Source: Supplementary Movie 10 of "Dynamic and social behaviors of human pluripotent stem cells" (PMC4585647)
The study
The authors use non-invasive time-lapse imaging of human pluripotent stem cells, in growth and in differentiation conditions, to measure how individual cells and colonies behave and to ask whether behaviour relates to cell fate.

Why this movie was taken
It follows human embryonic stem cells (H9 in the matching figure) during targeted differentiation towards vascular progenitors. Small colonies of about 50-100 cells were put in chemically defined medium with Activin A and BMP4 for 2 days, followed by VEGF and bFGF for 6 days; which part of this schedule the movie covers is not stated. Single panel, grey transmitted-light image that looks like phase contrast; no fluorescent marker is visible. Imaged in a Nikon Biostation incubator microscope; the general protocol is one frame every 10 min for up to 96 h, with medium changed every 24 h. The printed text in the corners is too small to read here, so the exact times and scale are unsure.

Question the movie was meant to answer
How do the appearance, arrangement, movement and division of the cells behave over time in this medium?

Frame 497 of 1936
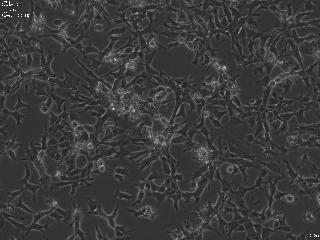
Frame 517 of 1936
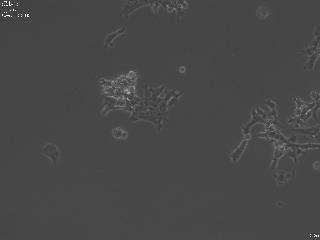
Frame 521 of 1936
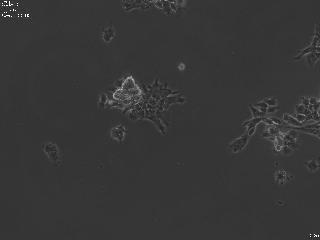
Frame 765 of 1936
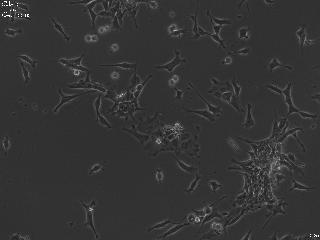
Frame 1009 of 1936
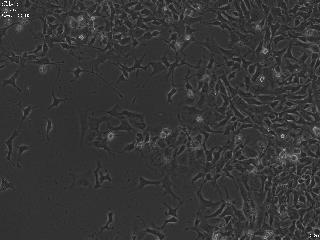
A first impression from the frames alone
A cohesive mound travels about a third of the field while its colony scatters. Seen: the smooth-rimmed mound lies in the left colony at 521-553, then right of centre at 608, 663 and 718, ringed by radially attached cells. A granular cluster left behind shifts much less. By 765 the rim is gone where a larger loose mass lies. Stage drift cannot explain such unequal shifts. Inference: some cells keep strong cell-cell adhesion during a general scattering and are hauled by, or ride on, mesenchymal-looking neighbours. Collective transport of a compact cluster is a different mode from the single-cell dispersal expected here.

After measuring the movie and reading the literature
Compact stem-cell clump moves while its neighbours scatter
In one field of differentiating human stem cells, one tight bright clump stayed together while its colony scattered, moved more than a third of the picture width and then merged with another group of cells; what moved it is not known.

When human embryonic stem cells are pushed towards vascular progenitors, colonies are expected to break up into single, motile, spread cells. In this movie most cells do. One part of one colony behaves differently: 1 of 1 mound that could be tracked.

The stretch begins at a splice: frame 517 opens a new, sparse field. A smooth-rimmed bright mound sits on the left edge of a flat colony. It hovers until about frame 565, then moves right and down, across its own colony, while other cells disperse. Tracked at all 52 available frames to 725, it ends 118.5 px from its start, over a third of the image width and four to five of its own diameters, in steps far smaller than itself. The first reader's observation holds. Debris stays put and distant cells show no net flow, so drift does not explain it. A granular remnant stays behind. The weak point is frames 605-625, where mound and colony brightness merge; cells may have been exchanged there. At 725-741 the mound meets cells below, loses its rim and becomes part of a larger mass.

The cause is untested. Spread cells are arranged radially round the mound, which would suit traction at its rim. But lopsidedness of material round it did not predict its next step, and at the shortest interval leaned slightly the wrong way. The test is crude, yet the hauling claim has no support. Strong adhesion is suggested by shape and unmeasured.

The source paper appears to use this mound as its Day 5 picture: the Figure 6a phase panel looks the same as frame 721. Staining beneath, from another field, shows compact TRA160/180-positive clusters among negative cells, and the text says a subset stayed pluripotent. Persistence of such clusters is therefore reported; I did not find their travel reported in the passages, Figure 6 or Supplementary Figure S5.

Colony travel is not special to this condition. In Movie 8 a flat cohesive colony's centre moved about 249 of 640 px between frames 300 and 495, growth included; in Movie 1 a round mound moved about 7% of the width over 180 frames. Three other movies were only viewed. The nearest paper I opened, PMC4743914, measures whole hESC colony displacement in culture; carcinoma clusters also migrate (PMC5862898).

What remains new is a single example: a compact mound leaving its scattering colony during vascular differentiation and joining another group. Whether leftover undifferentiated clusters do this generally needs reporters and more fields.

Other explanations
1. Stage drift or medium flow: about 0.01. Debris fixed, distant flow about 3-4 px summed.
2. One mound dissolves while another forms along the route: about 0.15. Against: overlapping body at every sampled frame. For: merged brightness at 605-625, and only every 4th frame is available, so partial exchange of cells there is quite possible.
3. Loose floating aggregate: about 0.04. Against: attached processes, persistent slow motion, spreading on contact.
4. Passive riding on moving spread cells: about 0.3, overlapping with the best explanation. For: nearby pixels share part of the drift (21,14), though this may be smoothing. Against: ring asymmetry does not predict steps.
5. Ordinary hESC colony motility, not special to this condition: about 0.4. For: in Movie 8 a flat cohesive colony moved about as far. Against: in dense growth culture (Movie 1) one round mound moved only about 43 of 640 px (7%) over frames 150-330.

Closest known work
PMC4743914 (opened at motility passages): nearest. Tracks whole hESC colonies in phase contrast, with centroid shift, displacement, distance and MSD; unhealthy colonies move farther from origin than healthy ones; protrusions are said to let colonies migrate. Same: whole-colony translocation of hESCs. What is left as new: one compact mound leaving its own scattering colony during vascular differentiation and fusing elsewhere.
PMC5862898 (opened at passages): loose tethered 4T1 carcinoma clusters translocate with reduced E-cadherin. Differs: cancer cells, loose clusters.
PMC4110749 (opened at passages): hESC single-cell motility, contacts and merged colonies; not cluster transport in differentiation.
Abstract openings only: PMC7820496 (E-cadherin knock-down gives partial EMT in hESCs), PMC10064534 (collective migration in hiPSC colonies), PMC6589087 (epithelial/mesenchymal sorting).
Self-propelled aggregates ('running spheroids') are a lead from memory; searches found nothing relevant.

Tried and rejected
Stage drift, floating and splice explanations rejected. Ring-asymmetry test of hauling: no relation, slightly the wrong way, no positive control. Timestamps: illegible at 320x240, and automatic stamp-change detection was contaminated by cells. At the paper's 10 min per frame, 521-725 would be about 34 h, but this file's interval is unconfirmed. Granular patches in later dense segments were looked at, not tracked. Movie 1: two starting points fell on the same object, so only the top mound to frame 330 is used. Movie 8: positions before 300 were unstable and not used; object area grew during tracking (8434 to 12670 px), so its shift includes growth.

